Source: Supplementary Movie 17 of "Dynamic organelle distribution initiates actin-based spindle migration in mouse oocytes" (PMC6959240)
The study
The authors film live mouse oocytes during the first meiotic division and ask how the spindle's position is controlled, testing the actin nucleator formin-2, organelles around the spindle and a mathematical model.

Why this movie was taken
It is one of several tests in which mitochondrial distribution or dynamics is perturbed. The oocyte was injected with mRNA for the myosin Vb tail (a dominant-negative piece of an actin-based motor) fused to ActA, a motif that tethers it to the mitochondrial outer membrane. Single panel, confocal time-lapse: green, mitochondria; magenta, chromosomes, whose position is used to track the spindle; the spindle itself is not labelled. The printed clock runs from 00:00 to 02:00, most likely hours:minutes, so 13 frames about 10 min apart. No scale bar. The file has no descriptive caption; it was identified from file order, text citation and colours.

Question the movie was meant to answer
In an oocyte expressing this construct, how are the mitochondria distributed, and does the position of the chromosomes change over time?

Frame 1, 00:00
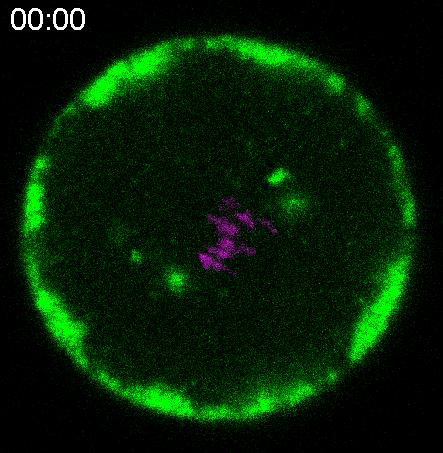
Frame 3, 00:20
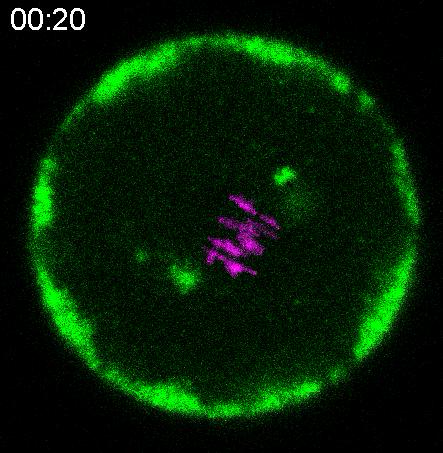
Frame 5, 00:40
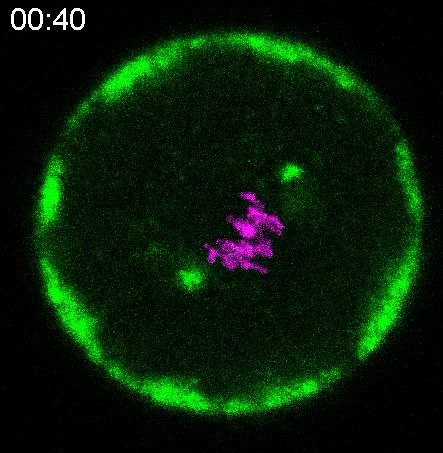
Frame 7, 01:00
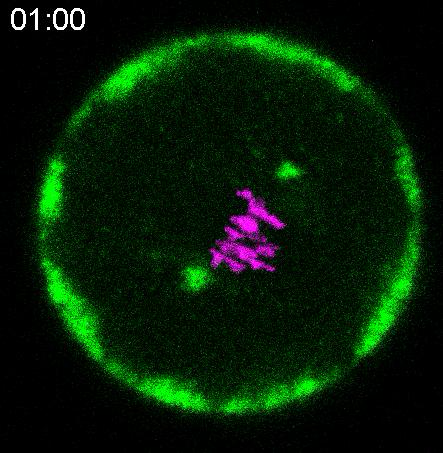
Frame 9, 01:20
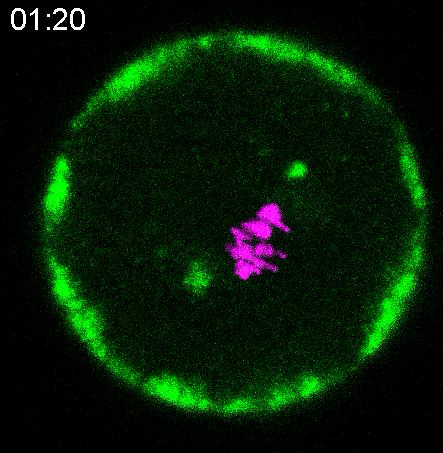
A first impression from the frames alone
The inner clusters barely move relative to each other for two hours, suggesting a mechanically quiet cytoplasm. Frames: the separation of the two clusters stays near 0.4 of the starting cell diameter throughout, changing by only a few percent by rough measurement, even while homologues separate and the cell elongates. The chromosome band also keeps its orientation relative to the cortical patches. Established: in mouse oocytes, actin and myosin Vb-bearing Rab11 vesicles normally stir the cytoplasm. Inference: the construct may reduce this stirring, perhaps by sequestering Rab11 vesicles or recruiting actin nucleators to the cortical mitochondria, so that the spindle lacks driving forces regardless of where mitochondria lie. Large clusters may also simply be too big to move much.

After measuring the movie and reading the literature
Still mitochondrial clumps do not show quiet cytoplasm
Two leftover clumps of mitochondria in this egg cell keep nearly the same spacing for two hours, but many clumps in one normal egg whose chromosomes move are about as still, and the authors found that small vesicles travel at normal speed in cells given this construct.

What is missing comes first. There is one oocyte with this construct, one pair of clusters, and one usable control oocyte. Beads, vesicle numbers and actin mesh cannot be measured from these movies, and frames ten minutes apart cannot show stirring on a scale of seconds.

In this oocyte nearly all mitochondria sit in cortical patches. Two clusters remain inside, one near each end of the chromosome plate, and their stillness is real: the separation averages 0.363 of the starting cell diameter, range 0.353-0.377, CV 1.9%, and the line joining them stays within 131-135 degrees. Patches and chromosome band keep their orientation until anaphase. But homologues part at right angles to this line, so anaphase barely challenges it. Both clusters also shift against the cell centre in the last two frames, and two fainter inner bodies fade.

The step from still clusters to a quiet cytoplasm is not supported. In the control oocyte of Movie 13 the chromosomes travel 0.155 of a diameter, yet 21 of 44 pairs among ten followed clusters vary as little in spacing as the construct pair, and the 11 pairs straddling the chromosomes have the same median variation, 0.0069 of a diameter. The tracking does register motion: one control cluster drifts 0.079 of a diameter against the rest.

Some measurements point the other way. Seven control pairs at matched separation move about twice as much, and 11 of 21 control clusters were lost or merged, which favours still ones. Movie 16 seemed still under strict linking but not under permissive linking, where its noise is also larger, so I drop it as support.

The authors made the more direct test. They tracked Rab11a endosomes every 3.87 s; with myosin Vb tail-ActA, speed did not differ from control (p = 0.42, n = 10), and the construct was not seen on cytoplasmic endosomes. ATP and calcium readouts did not differ either. This meets, for vesicle speed, the refutation condition the first reader set. I found no actin-mesh measurement for this construct, so that half stays open.

One loose end remains. The authors say a pool of Rab11 sits with mitochondria and tail at the cortex, significance unclear; it is visible in Supplementary Fig. 2i. Loss of vesicle number rather than speed is not excluded.

The observation stands for one pair in one oocyte. Why the clusters are slow, whether size, crowding or anchoring to the spindle surround, is inference and untested. Interest is low.

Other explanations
1. Construct quiets the cytoplasm (first reader), about 7%. For: spindle migration is reduced (Fig. 4l,m); a Rab11 pool co-localises with mitochondria and tail at the cortex; control pairs at matched separation move about twice as much. Against: Rab11a speed unchanged; construct not on cytoplasmic Rab11 endosomes; 21 of 44 control pairs as still.

2. Clusters held by the spindle or its actin/ER surround, about 25% as a contributor. For: they sit at either end of the plate (166 deg apart seen from the chromosomes). Against: spacing hardly changes at anaphase, but that stretch is at right angles, so the test is weak. Spindle and ER are unlabelled: untested.

3. Drift, registration or repeated-frame artefact, under 1%. Cluster areas and chromosomes change, and the cortical profile correlation falls from 1.0 to 0.74.

4. Fewer Rab11 vesicles or less actin mesh at normal vesicle speed, about 7%. Not tested in what I read; only the cortical Rab11 pool hints at it.

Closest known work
PMC6959240 (source, opened) is nearest: same construct and apparently the same oocyte; tests the proposed mechanism through Rab11a speed and finds no difference. Left over: only that the cluster spacing is nearly constant, which is not plotted and, by the control, not distinctive.
PMC11484396 (opened, passages): large mitochondrial clusters lie inward in normal MI mouse oocytes; passages read do not cover cluster motion.
Abstract openings only: PMC5021521 (Spir, myosin V and Rab11 complex), PMC11095938 (FMNL2, mitochondria and spindle migration), PMC5688094 (vesicle and actin-mesh motion in Drosophila oocytes).

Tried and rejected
Chromosome centroid in a check, contaminated by clock text; redone in a check. Strict linking could select still clusters: relaxing it hardly changed the control but overturned the Movie 16 result. My first wording, that large clusters are still 'whatever the treatment', is withdrawn: only one control oocyte supports it. The earlier novelty label 'already known' is changed, because no paper I opened reports cluster stillness; it is the mechanism that the source tests. Movies 14 and 15 had too few discrete clusters; Movie 18 is a simulation.

